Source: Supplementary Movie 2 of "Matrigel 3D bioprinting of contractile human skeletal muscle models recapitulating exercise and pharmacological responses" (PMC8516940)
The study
The authors print primary human skeletal muscle precursor cells suspended in pure Matrigel as dumbbell-shaped models on agarose in 24-well plates. Two short pieces of pipette tip are inserted by hand as flexible posts, one in each end, and the cells are then put in differentiation medium. The authors test how the models respond to electrical pulse stimulation and to drugs.

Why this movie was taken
It shows a model after addition of 10 µg/mL blebbistatin, a myosin inhibitor, as the companion to a movie of a model without the drug (17-year-old donor, 17 days of differentiation, 1 ms pulses at 25 Hz for 300 ms, 400 mA). This model is called a littermate control; its donor, age and pulse settings are not restated and are presumably the same. Single view through a stereo microscope, with no fluorescent marker. The stimulation system is a circuit board used as the plate lid, with two U-shaped platinum electrodes per well parallel to the model. Frame interval and scale are not given.

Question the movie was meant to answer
With blebbistatin present, do the model or its posts move during the recording, and if so, how?

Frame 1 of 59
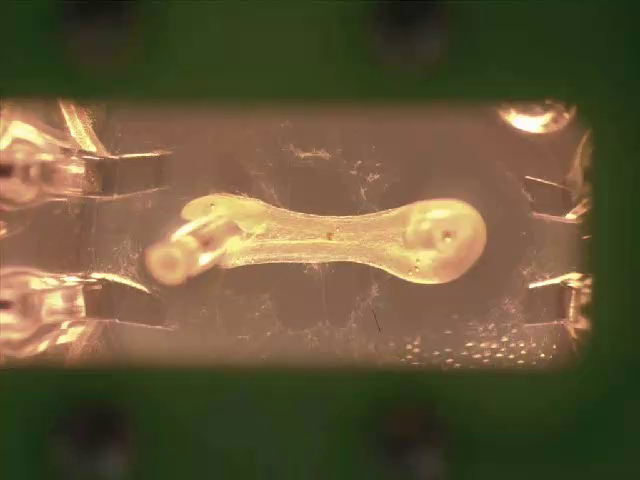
This model is a small engineered human muscle: precursor cells printed in Matrigel, which in differentiation medium normally fuse into multinucleated myotubes and, as they mature, assemble sarcomeres. Fine lengthwise streaks run through the narrow waist between the two bulbous ends, consistent with myotubes or matrix aligned along the axis joining the posts, though without a marker the two cannot be told apart. The waist probably reflects both the printed dumbbell shape and cells compacting the gel between anchors.

Each pulse should depolarise the myotube membrane, release calcium from the sarcoplasmic reticulum and free actin for myosin. At 25 Hz, successive twitches should sum over 300 ms. In the companion movie without drug the posts do draw together, by about 4% of their spacing, as the waist thickens. Blebbistatin holds myosin in a weakly actin-binding state and should largely spare the calcium signal, so the test is whether motion needs myosin force.

Although captioned as a littermate, this appears to be the same construct as in the companion movie: the mid-waist particle, the streaks and the strands around it match. It still holds both posts, but less of the leaning one: a free-ended lobe now lies beside that post, where without drug tissue covered more of its flanks. Lost tissue tension, earlier contractions or handling could each explain that change. The post leaned the same way without drug, so its lean is not a drug effect.

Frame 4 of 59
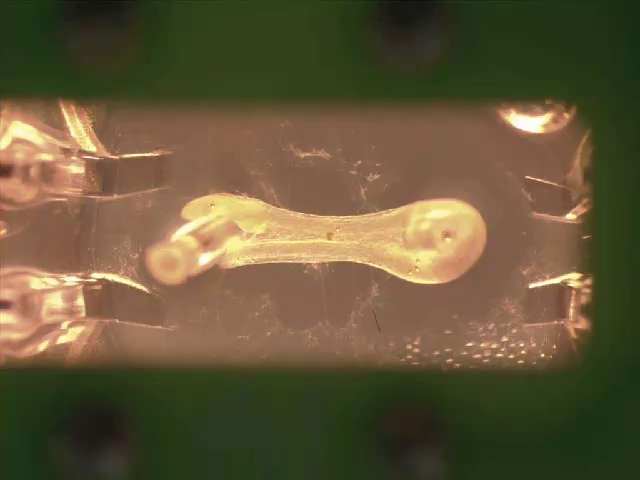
The muscle stays mechanically quiet over these first frames: the waist keeps its length and width, the free end of the leaning post does not swing toward the other end, and small inclusions in the waist and bulbs hold their places. The myotubes therefore produced no visible net shortening, and no spontaneous twitching shows either.

This is what blocked myosin would look like, but it is not yet evidence for the block. Nothing in the frames marks when a pulse is delivered, so the myotubes may simply be unstimulated and at rest. In the companion movie without drug the muscle is equally still before it contracts, and then takes about five frames to shorten and more than ten to relax. If the two were filmed at the same rate, a contraction of that kind could not slip between frames here, though a much smaller or briefer one might. Nor does the tissue slacken or lengthen, so any drug-induced loss of resting tension was either complete before recording or too slow or small to show here.

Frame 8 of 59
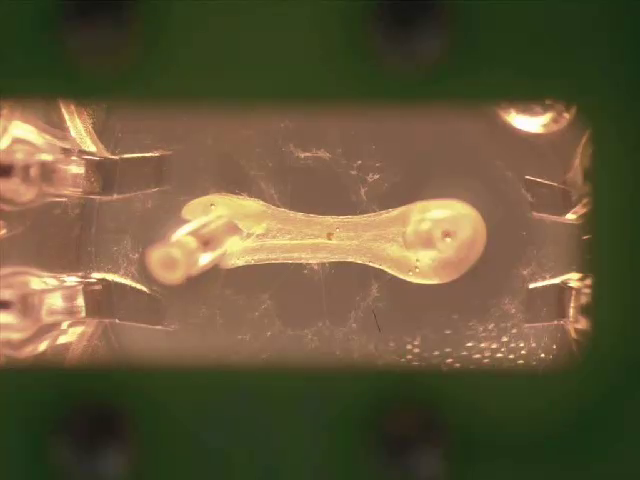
The muscle remains mechanically still. Through each frame of this interval, the rounded end keeps its outline around its post, the small inclusions beside that post hold their spacing, and the waist neither shortens nor thickens. The leaning post, which should amplify any pull at its free end, does not swing either. The myotubes therefore generated no visible net force, either as a brief twitch that recovers or as a slow drift.

The longer quiet run makes spontaneous contraction less likely, but it adds little about the drug. No visible cue shows that a pulse train was delivered, so blocked myosin and unstimulated myotubes still look the same. The waist also stays taut in shape, without sagging or lengthening. Its form is probably now held by matrix and the passive stiffness of the cells, though residual non-muscle myosin tension cannot be excluded.

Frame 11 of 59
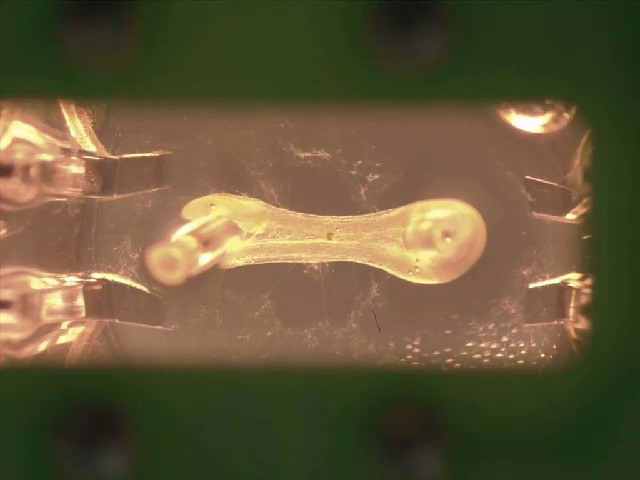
The muscle stays still again, now judged best at the end held by the leaning post. The tissue gripping that post neither pulls on it nor slips, and the small inclusion in the lobe beside it keeps its distance from the dark particle in the mid-waist through every frame.

That fixed spacing adds one point. If some myotubes shortened while the posts held the overall length, the active stretch would draw in and stretch its neighbours, shifting such landmarks relative to each other. In the companion movie without drug, the lobe and the mid-waist particle do come together, by about 2% of their spacing. No such shift shows here, so uneven contraction hidden by stiff anchors is also unlikely, at least above the resolution of this view. The mid-waist particle is the safer landmark: it is present without drug, whereas the lobe inclusion is not, and could be a small bubble, droplet or drug aggregate resting on the tissue.

Myosin held off actin by blebbistatin would give this result, but so would unstimulated myotubes, since still no pulse can be identified. The attachment also shows no creep, so the passive load on it is probably steady over this interval.

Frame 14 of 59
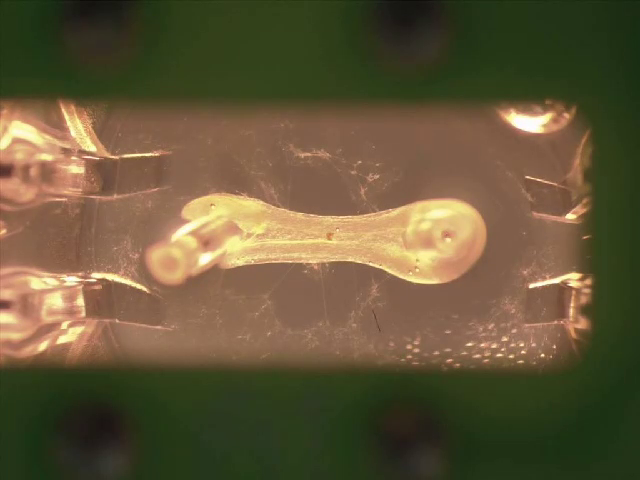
The muscle again shows no contraction. The rounded end, the post seen nearly end-on inside it and the inclusions along its margin keep their positions through every frame, and the waist and leaning post at the other end do not move either. The myotubes therefore produced no resolvable shortening, and the tissue is neither relaxing from an earlier pull nor slowly lengthening.

This extends the quiet baseline without changing its meaning. Blebbistatin keeping myosin from generating force on actin remains the expected explanation if a pulse train fell in this interval, but nothing in the frames reveals one, so unstimulated myotubes would look the same. The steady shape also fits a balance between whatever passive tension the tissue carries and the resistance of the posts, though stillness alone cannot show how large that tension is.

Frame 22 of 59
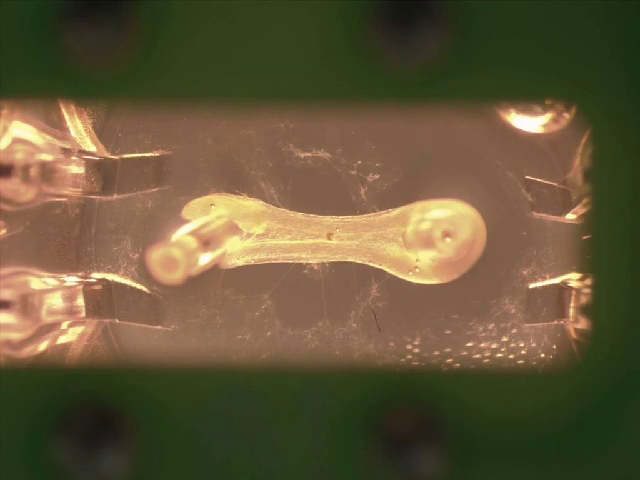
The muscle stays at rest, with no resolvable contraction or recovery. The free end of the leaning post holds its distance from the tissue lobe beside it, the particle in the mid-waist stays put, and the rounded end keeps its outline around the other post. More than a third of the recording has now passed without visible force on either anchor.

If a pulse train has been delivered, a summed contraction lasting many frames, as in the companion movie without drug, should be plain, so its absence would fit myosin being held off actin. The lack of any stimulus cue still leaves unstimulated myotubes as an explanation. Blebbistatin is known from other work to be photoconverted by light below 500 nm, with release of damaging reactive oxygen species (PMC4886532), so bright illumination could in principle weaken the block. No movement returns here, which is only weak evidence of lasting inhibition.

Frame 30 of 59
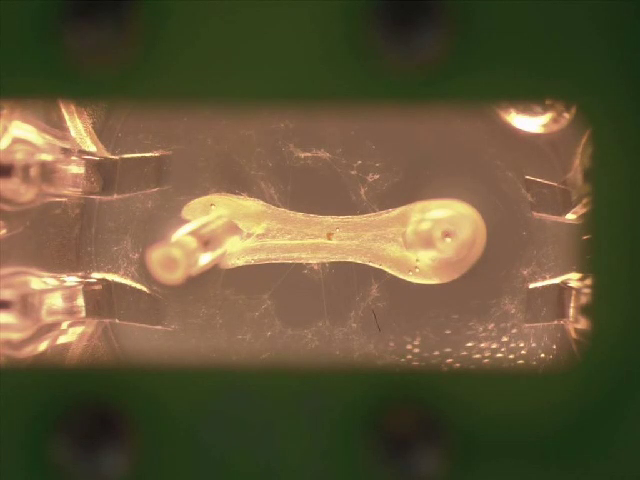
The muscle remains still at about the midpoint of the recording. The myotubes neither shorten the waist nor bend the leaning post, whose free end keeps its place beside the tissue lobe in every frame examined, and the rounded end stays equally fixed around its own post. No slow shortening builds up either, so there is no sign of sustained contracture, the lasting cross-bridge tension that overstimulated or damaged muscle can develop when calcium stays high.

That absence says little about calcium itself. With blebbistatin keeping myosin from generating force, myotubes could still depolarise and release calcium without moving, because this view detects only the final mechanical step. Stillness therefore cannot tell us whether the cells remain excitable. It fits inhibited myosin, but as before, no visible cue confirms that a pulse train arrived.

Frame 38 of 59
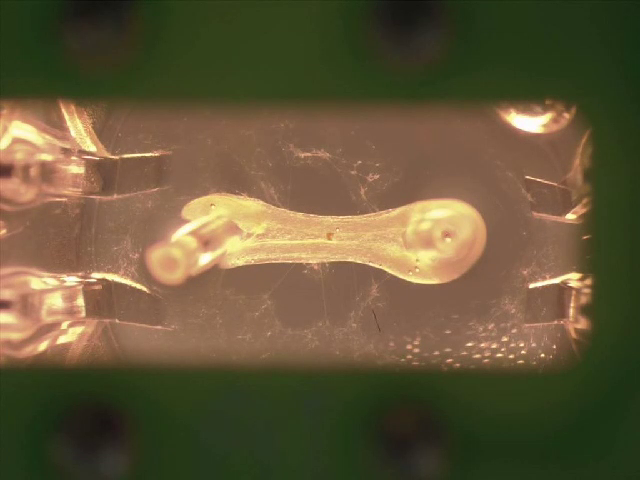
The muscle stays mechanically silent, now about two-thirds through the recording. The myotubes do not pull the leaning post, whose free end keeps its distance from the tissue lobe, and the waist particle and the rounded end hold their places through every frame examined.

The fine strands beside the waist, possibly cells that have left the construct or remnants of matrix, also stay put. Any that are attached to the tissue should be tugged sideways or lengthwise if the waist contracted, so their stillness gives modest extra support for no movement at the tissue margin.

Myosin held off actin by blebbistatin remains the expected cause. The small bright droplets in the well, which might be gas bubbles or condensation, do not visibly grow or multiply, so they give no hint of electrode activity either. Unstimulated myotubes therefore cannot be excluded.

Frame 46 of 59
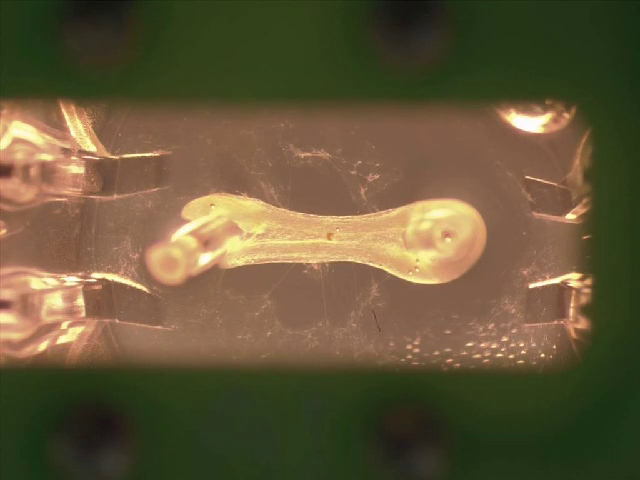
The muscle stays still, with no resolvable shortening or recoil three-quarters of the way through the recording. The leaning post keeps its angle and its spacing from the tissue lobe, and the mid-waist particle and rounded end hold their places.

The dose makes strong inhibition plausible. At 10 µg/mL, blebbistatin is nominally about 34 µM, more than dissolves stably in water: reported solubility is 7–20 µM, settling near 9 µM as excess drug precipitates. Even that exceeds the roughly 0.1–0.3 µM that half-inhibits isolated skeletal myosin (PMC4886532), although penetration into the tissue is not measured here. It should also inhibit non-muscle myosin II, half-blocked at roughly 0.5–5 µM, which helps cells maintain tension on their matrix. The posts do not spring outward as that tension would be lost, so any such relaxation probably finished before filming, or the remaining shape is set passively by matrix and cell structure. Compared with the drug-free recording, the rounded end does sit slightly further out, by about 2% of the post spacing, which hints at earlier relaxation but is close enough to the alignment error to stay uncertain. The pulse timing is still not visible, so the stillness fits the block without proving it.

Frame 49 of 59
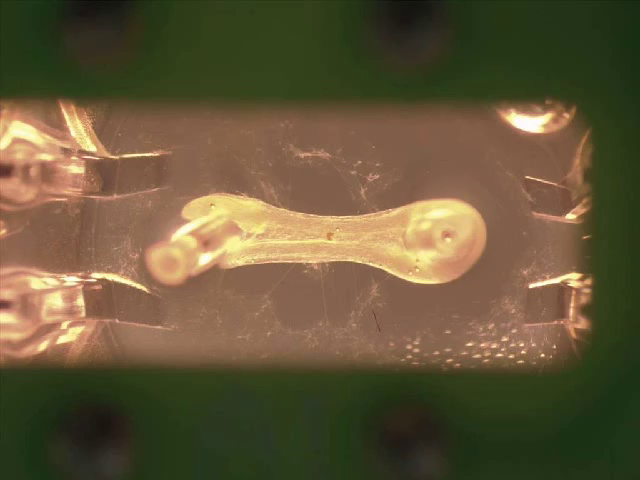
The muscle remains mechanically silent: the myotubes neither shorten the waist nor tug the leaning post, whose free end keeps its spacing from the adjoining tissue lobe and its small inclusion through every frame of this interval. The rounded end and mid-waist particle are equally fixed, so no contraction, recoil or slow relaxation is resolved.

This still fits blebbistatin holding myosin off actin. A third possibility besides the drug and absent stimulation, that this construct never contracted well, is unlikely. The companion movie without drug appears to show this very tissue, with the same mid-waist particle and surrounding strands, and there its two posts draw together by about 4% while the waist thickens by nearly 6%. Its myotubes had therefore built working contractile machinery. What remains open is whether they were still healthy and excitable when this was filmed, because damage or rundown between recordings would also silence them. Calcium transients without movement would separate blocked myosin from muscle that was not excited. Recovery after washout would help too, though blebbistatin is hard to wash out completely (PMC4886532).

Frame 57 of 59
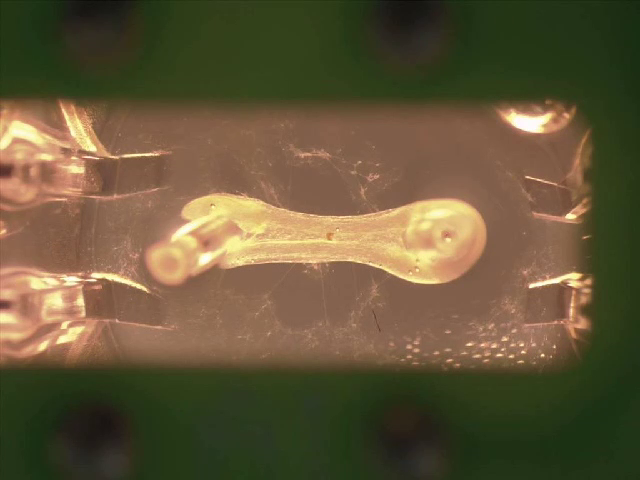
The muscle nears the end of the recording as it began, with no resolvable contraction. Through this interval the rounded end keeps its outline around its post, the inclusions at its margin hold their spacing, and neither the waist nor the leaning post shifts. So far the answer to the movie's question is that neither the model nor its posts visibly move: the spacing of the posts has stayed constant to within about 0.1%, against the roughly 4% by which they close in the drug-free recording.

If pulses were delivered as in the companion movie, this stillness would add a useful control. The current alone, through fluid flow, heating or electrode vibration, would not be enough to displace the posts, so the movement seen without drug would more likely come from myosin pulling on actin inside the myotubes. Blebbistatin blocking that step remains the most probable explanation here. Because both movies appear to show the same tissue, the comparison is closer to before-and-after than between siblings. It still assumes that the stimulus arrived, which no frame shows, and that the muscle stayed excitable.

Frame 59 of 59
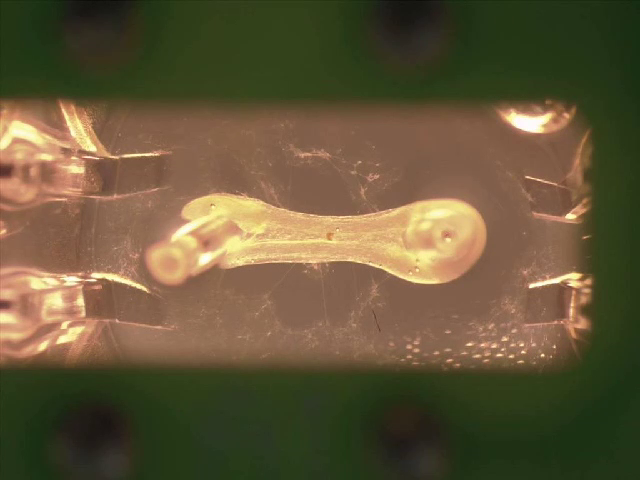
The muscle stays still through the last three frames, so no late or delayed contraction changes the conclusion. The rounded end keeps its outline around its post, the inclusions along its margin keep their spacing from the mid-waist particle, and the leaning post does not swing toward the other end. The myotubes therefore end the recording without resolvable shortening. Nor is there any recoil: without drug, this tissue's posts had not quite returned to their starting spacing when that recording ended, well over ten frames after the peak, so a recent contraction should have left a trace.

Blebbistatin probably acts at the last step of excitation-contraction coupling, leaving myosin unable to make force on actin even if the membrane and calcium store still respond. The intact streaked waist suggests a block of force rather than gross tissue loss, but it does not show whether the myotubes are alive or excitable. Unstimulated or no longer excitable muscle would look the same in this movie alone.

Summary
This model is a small human muscle anchored to two posts. Its precursor cells normally fuse into myotubes, in which a pulse depolarises the membrane, calcium leaves its store and myosin pulls on actin. In the companion movie without drug, what appears to be this same tissue draws its posts together by about 4% and thickens its waist by nearly 6%. Blebbistatin should block the last step by holding myosin in a weakly actin-binding state.

From frame 1 to frame 59 the tissue made no resolvable movement. Early on (frames 1–14), the waist kept its length and the leaning post kept its angle, with no spontaneous twitch. By mid-movie (frame 30), no contracture had built up. Late on (frames 46–59), there was still no contraction, recoil or slow relaxation. The mid-waist particle and the inclusions in both ends kept their spacing, so no uneven internal shortening was resolved either. The tissue stayed on both posts, its shape probably held by matrix and passive cell stiffness. Real times are unknown. If the 300 ms pulse train covers the five or so frames of shortening in the companion movie, and both were filmed at one rate, this recording lasts roughly 3 seconds.

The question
Neither the model nor its posts visibly move. In all 59 frames the post spacing stays constant to within about 0.1% and the waist width to within about 0.2%. The drug-free contraction lasts many frames, so at the same frame rate one like it could not have been missed; only far smaller or briefer movements could.

The movie answers the causal question only partly. Blocked myosin is the most probable reason. Poor contractility from the start is unlikely, because the companion movie, despite the "littermate" caption, shows the same mid-waist particle, streaks and surrounding strands, and that tissue contracts. But no frame here marks a pulse, so unstimulated muscle, or muscle that lost excitability between recordings, would look the same.

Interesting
1. The waist neither sags nor lengthens during filming although blebbistatin should also inhibit non-muscle myosin II. Compared with the drug-free recording, the rounded end sits about 2% of the post spacing further out, so some relaxation may have come earlier. Confidence is high for the stable shape here, low for the earlier change, which is close to the alignment error. Film continuously from drug addition, then cut the waist and measure recoil.

2. Fine lengthwise streaks run through the waist, one nearly continuous and recognisable in both recordings. They could be aligned myotubes or tensioned matrix. Confidence is moderate for alignment, low for identity. Stain for myosin heavy chain, α-actinin and laminin.

3. The tissue's hold on the leaning post changed between recordings: without drug it covers more of the post's flanks, whereas here it leaves a free-ended lobe beside the post. Lost cell tension, repeated contraction or handling could have caused this. A weaker grip could also reduce post movement without any block of myosin, but the waist and its particle would still move, and they do not. Confidence is high for the difference, low for its cause. Image the attachments in 3D before and after the drug, with a vehicle control.

